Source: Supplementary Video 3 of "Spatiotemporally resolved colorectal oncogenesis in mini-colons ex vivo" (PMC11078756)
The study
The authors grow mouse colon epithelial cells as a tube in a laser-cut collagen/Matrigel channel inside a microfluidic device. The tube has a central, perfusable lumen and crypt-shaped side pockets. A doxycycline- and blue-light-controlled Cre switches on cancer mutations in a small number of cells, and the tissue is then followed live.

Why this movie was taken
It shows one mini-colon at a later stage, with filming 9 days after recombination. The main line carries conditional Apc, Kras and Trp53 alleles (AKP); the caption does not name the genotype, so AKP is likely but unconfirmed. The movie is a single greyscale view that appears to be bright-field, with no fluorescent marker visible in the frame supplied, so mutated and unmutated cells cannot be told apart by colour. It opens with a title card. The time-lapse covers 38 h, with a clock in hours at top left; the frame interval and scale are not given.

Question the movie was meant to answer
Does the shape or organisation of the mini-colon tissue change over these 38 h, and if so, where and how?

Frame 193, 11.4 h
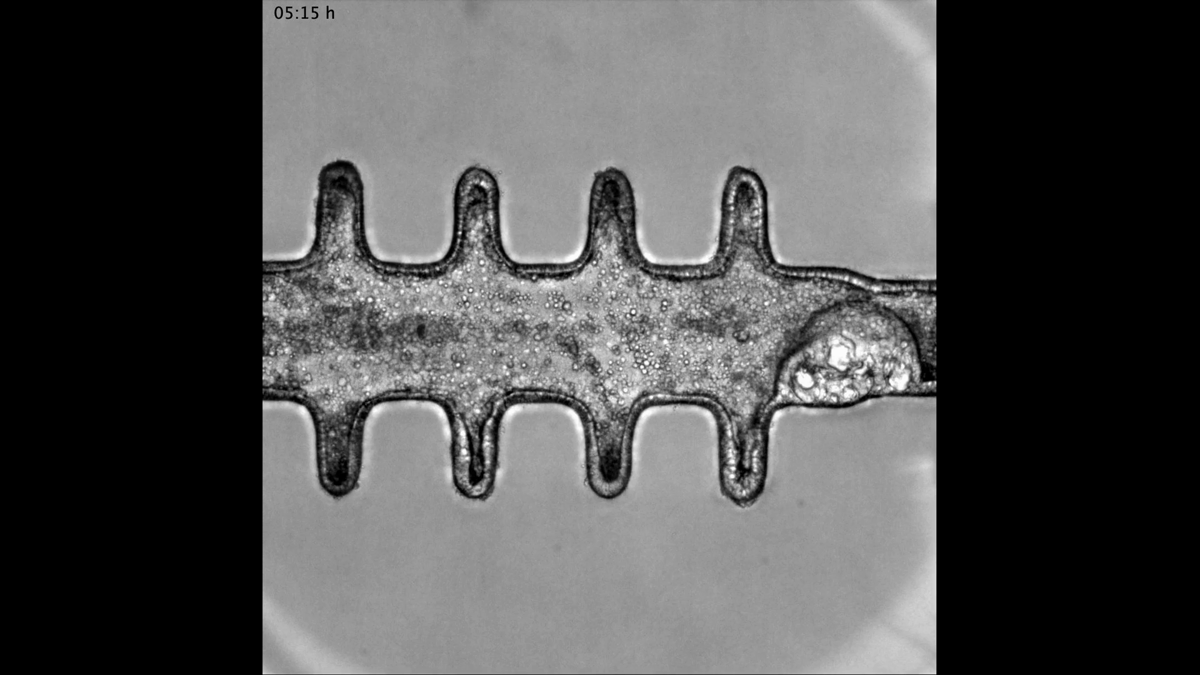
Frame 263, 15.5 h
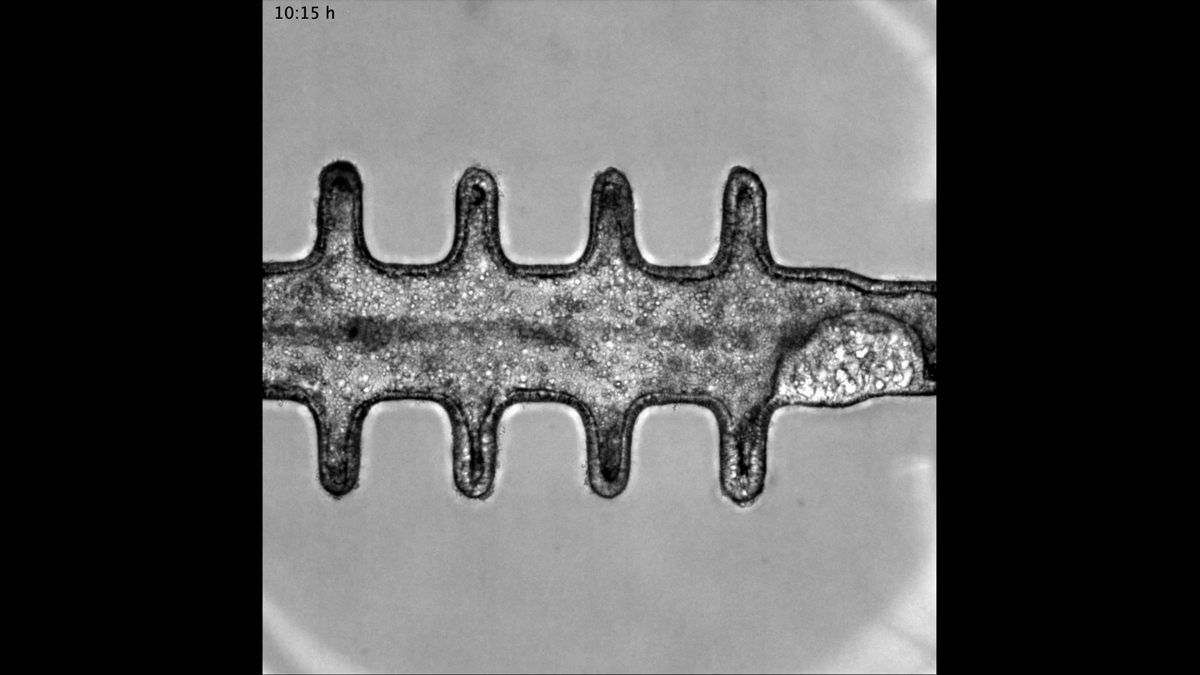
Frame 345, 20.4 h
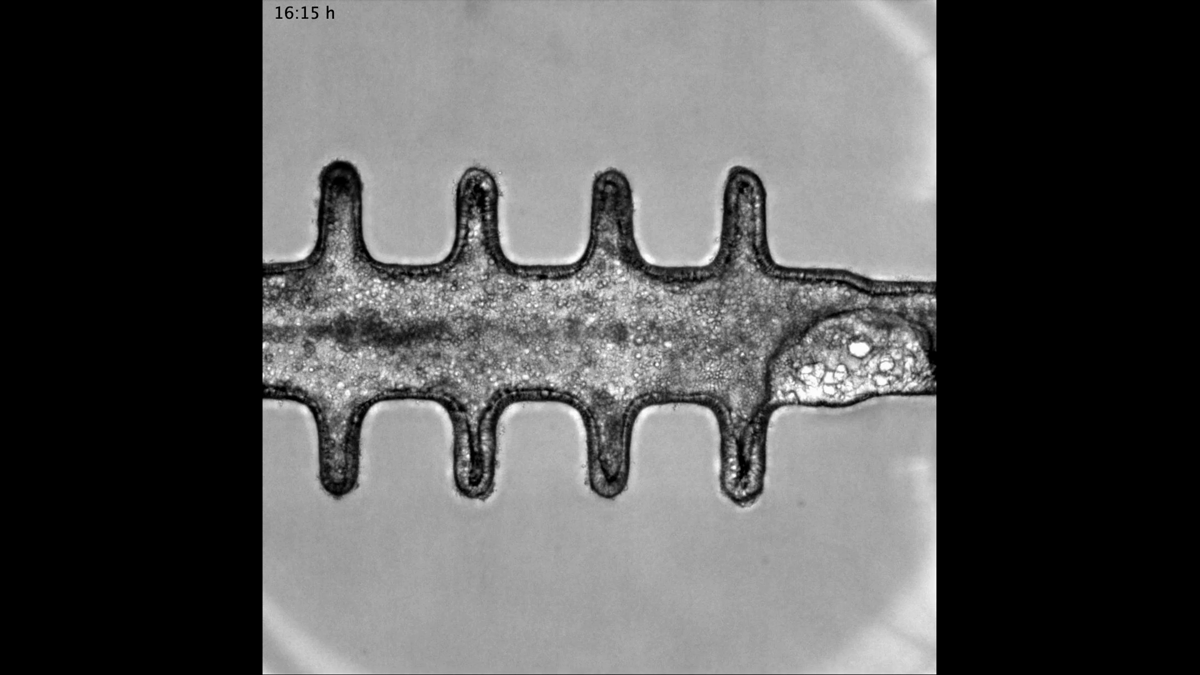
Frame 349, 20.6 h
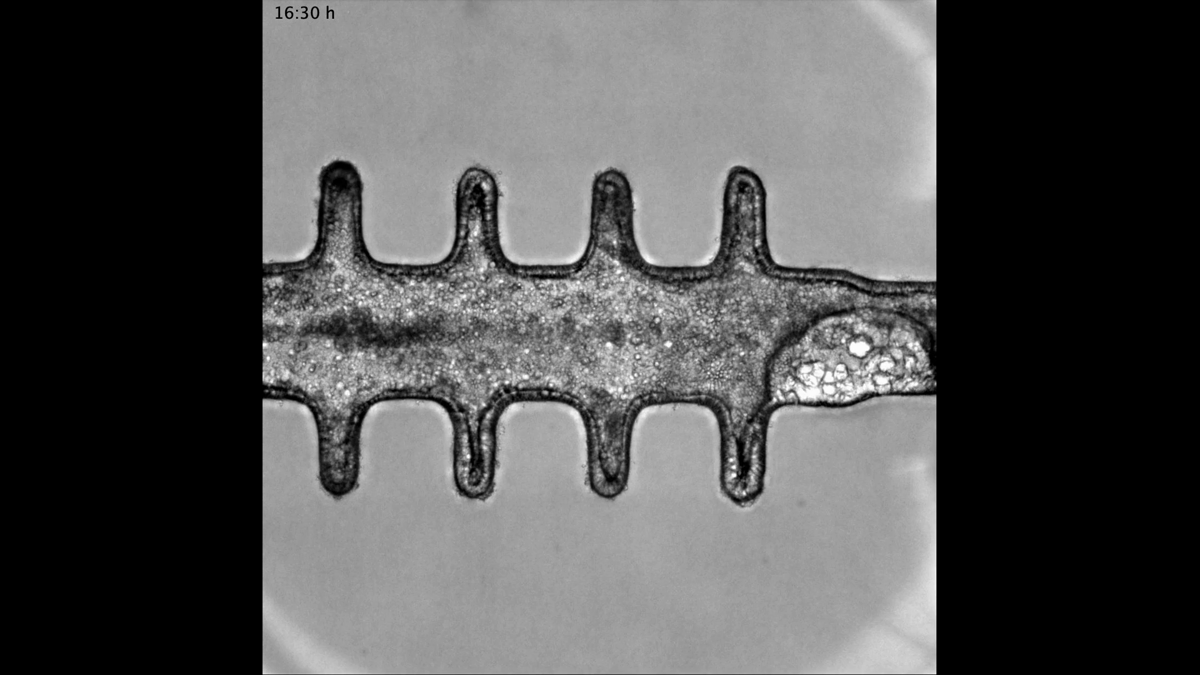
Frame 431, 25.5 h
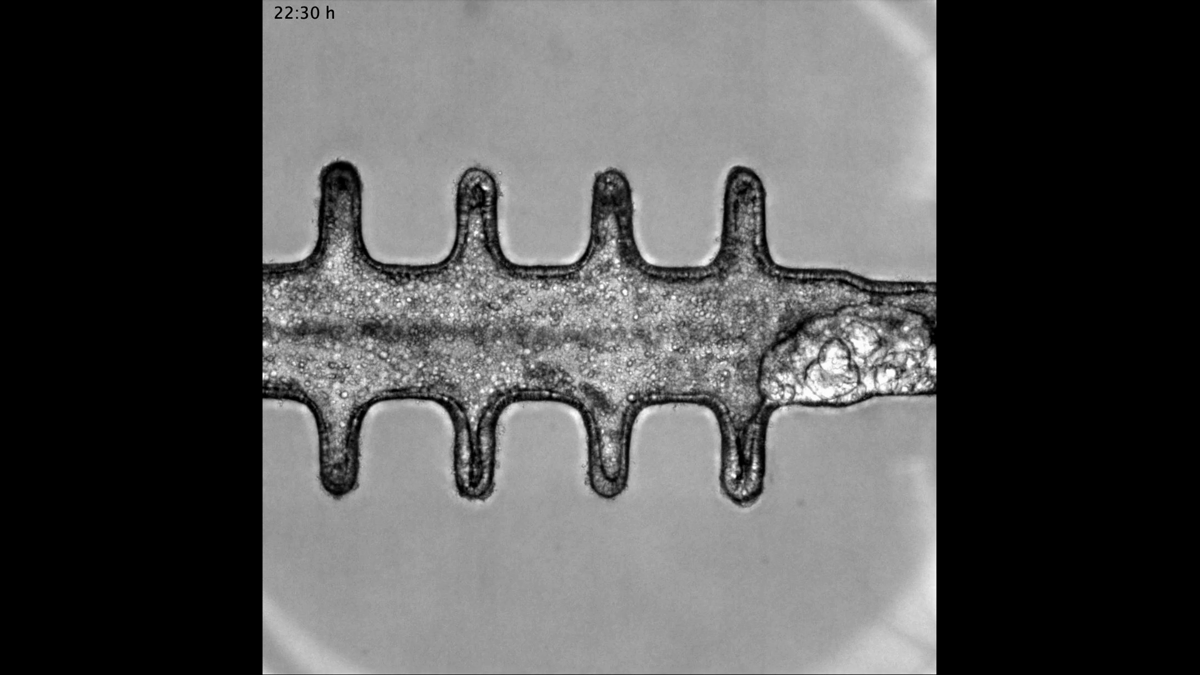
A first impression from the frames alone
The dome's cavities appear to go through repeated cycles of coarsening and subdivision. Frames: a few large bright compartments at 05:15 are replaced by many small ones by 10:15. These enlarge again to a notched compartment at 22:30 and one smooth vacuole at about 26:00, which is then crowded and divided into several vacuoles by 36:15. Passive merging of fluid cavities should mainly reduce their number, so the return to many small cavities needs another process: leakage and refilling, infolding, new lumens between dividing cells, or change of depth. The first subdivision follows the collapse and the second follows the first flush, so loss of tension may be a shared trigger. This is an inference from two events only.

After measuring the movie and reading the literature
Tumour cavities fuse, shrink and new ones appear
In one mini-colon tumour the bright cavities went from few and large to many and small and back, but of the cavities that could be followed one shrank, two appeared to fuse and three bright bodies grew in place, and none was seen to divide.

What could not be tested comes first: no depth, membrane or apical information exists here, so whether a cavity divides or is overlain by another cannot be decided. The finding rests on one tumour and two events.

The change in look is real in both events. The cycle of division is not shown: in 0 of 2 events could a large cavity be followed into daughters.

In the first event the dome drops within one 15-minute interval (frames 211-215), a change confined to the dome (0.138 against 0.07-0.09). The central cavity falls from 487 to 217 px, rebounds to 291, then falls to 70 by frame 255. It shrinks rather than being seen to split. The left cavity becomes lobed, which may be folding. A neighbouring cavity later inflates to 265 px.

Coarsening is the clearest part. Two cavities lose their shared wall between frames 431 and about 441 and the notched outline rounds. The cyst then grows from 2593 to 5211 px. Similar wall loss occurs in one tumour of Video 2; another cyst there simply grows. Neither shows a cycle.

In the second event the cyst becomes scalloped, with inward lines, and then crowded. Its outline persists, two bright bodies enlarge at fixed positions (5 to 271 px and 8 to 166 px), and outlines cross. New cavities in the wall, in front or behind fit this as well as partition does. Sharpness within the dome also rises, so some apparent growth may be focus. The Methods describe extended-depth processing of bright-field images, without saying it was used here.

The lost-tension trigger is neither supported nor refuted. At the flush the cyst dips by 6% and recovers, with no sustained deflation, but its earlier growth stalls; the tracer underestimates the cyst top from about frame 519, so the stall is uncertain. New bodies appear 3-4 h later. In the first event, lines precede the drop. A further dome-only jump at frames 605-609 follows the start of subdivision and is unexplained.

The paper reports cystic tumours and shows them as stills; the passages read do not describe cavity dynamics, and several figures and Videos 4 and 5 were not opened. The nearest opened work, on pancreatic cancer organoids, already shows nucleation, swelling and fusion; pressure loss leading to complex lumens is also known. This is best read as known lumen behaviour in an engineered colon tumour (about 0.6), with true repartition of an inflated cyst possible (about 0.13).

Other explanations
1. True subdivision by infolding walls or septa. For: inward lines at 521-565, lobing at 215. Against: 0 of 2 events show a followed parent-to-daughter partition. About 0.2, mainly event 2.
2. Purely optical change: constant cavities entering and leaving focus or swapping in a composite. For: single view; possible depth compositing; sharpness rise within the dome. Against: fixed positions with in-place growth; channel wall below the dome (0.0039-0.0041) and crypt (0.0025-0.0031) show no sharpness trend; dome-only drop at 211-215. Not excluded by 2D data; about 0.15 as the sole cause.
3. Shared loss-of-tension trigger (can coexist with any of the above). For: shrinkage of the central cavity starts at the dome drop; cyst growth stalls after the flush, with a -6% dip. Against: lines precede the drop; no sustained cyst shrinkage; new bodies lag by about 3-4 h; a third dome-only jump (605-609) comes after subdivision began; 2 events only. About 0.15; not refuted.
4. Proliferation filling lumens, cribriform-like. For: known in colorectal 3D culture (abstract). Untestable here without nuclear or membrane markers; compatible with 1 and with the best reading.

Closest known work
Nearest opened: PMC11269295 (passages), pancreatic cancer organoids whose microlumens nucleate, swell and fuse, plus death-based hollowing. Same: nucleation, growth, fusion in a tumour. Left as new here: only that it is seen live in an engineered colon tumour, with a later return to many bright bodies whose origin is unresolved.
PMC12238380 (opened, passages): epithelial spheres go from more lumens to one by fusion. Differs: no return to many.
PMC12807866 (opened, passages): raised permeability collapses lumens; about half of treated spherical pancreatic organoids become branching. Already supplies the 'lost pressure gives complex lumens' idea.
PMC5226489 (abstract only): cribriform morphology in Caco-2.
Tallapragada 2021, intestinal organoid inflation-collapse: title seen in a reference list; PMC8419000 not in the open collection; lead, not read.

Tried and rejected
Blob count and largest area per frame: noisy, not validated. Dome apex profile: locked onto a fixed edge, discarded, so the size of the dome drop is unmeasured. Ring tracing after about frame 565 and for the left cyst of Video 2: jumps to other edges, not used; top of main cyst underestimated from about 519. Seeded tracks backwards beyond frame 557 jump to other objects and were not used; so did the central cavity before 193. Focus as the sole cause: not fully excluded. Two lumen-remodelling searches found no repeated coarsening and subdivision cycle, a limited search.

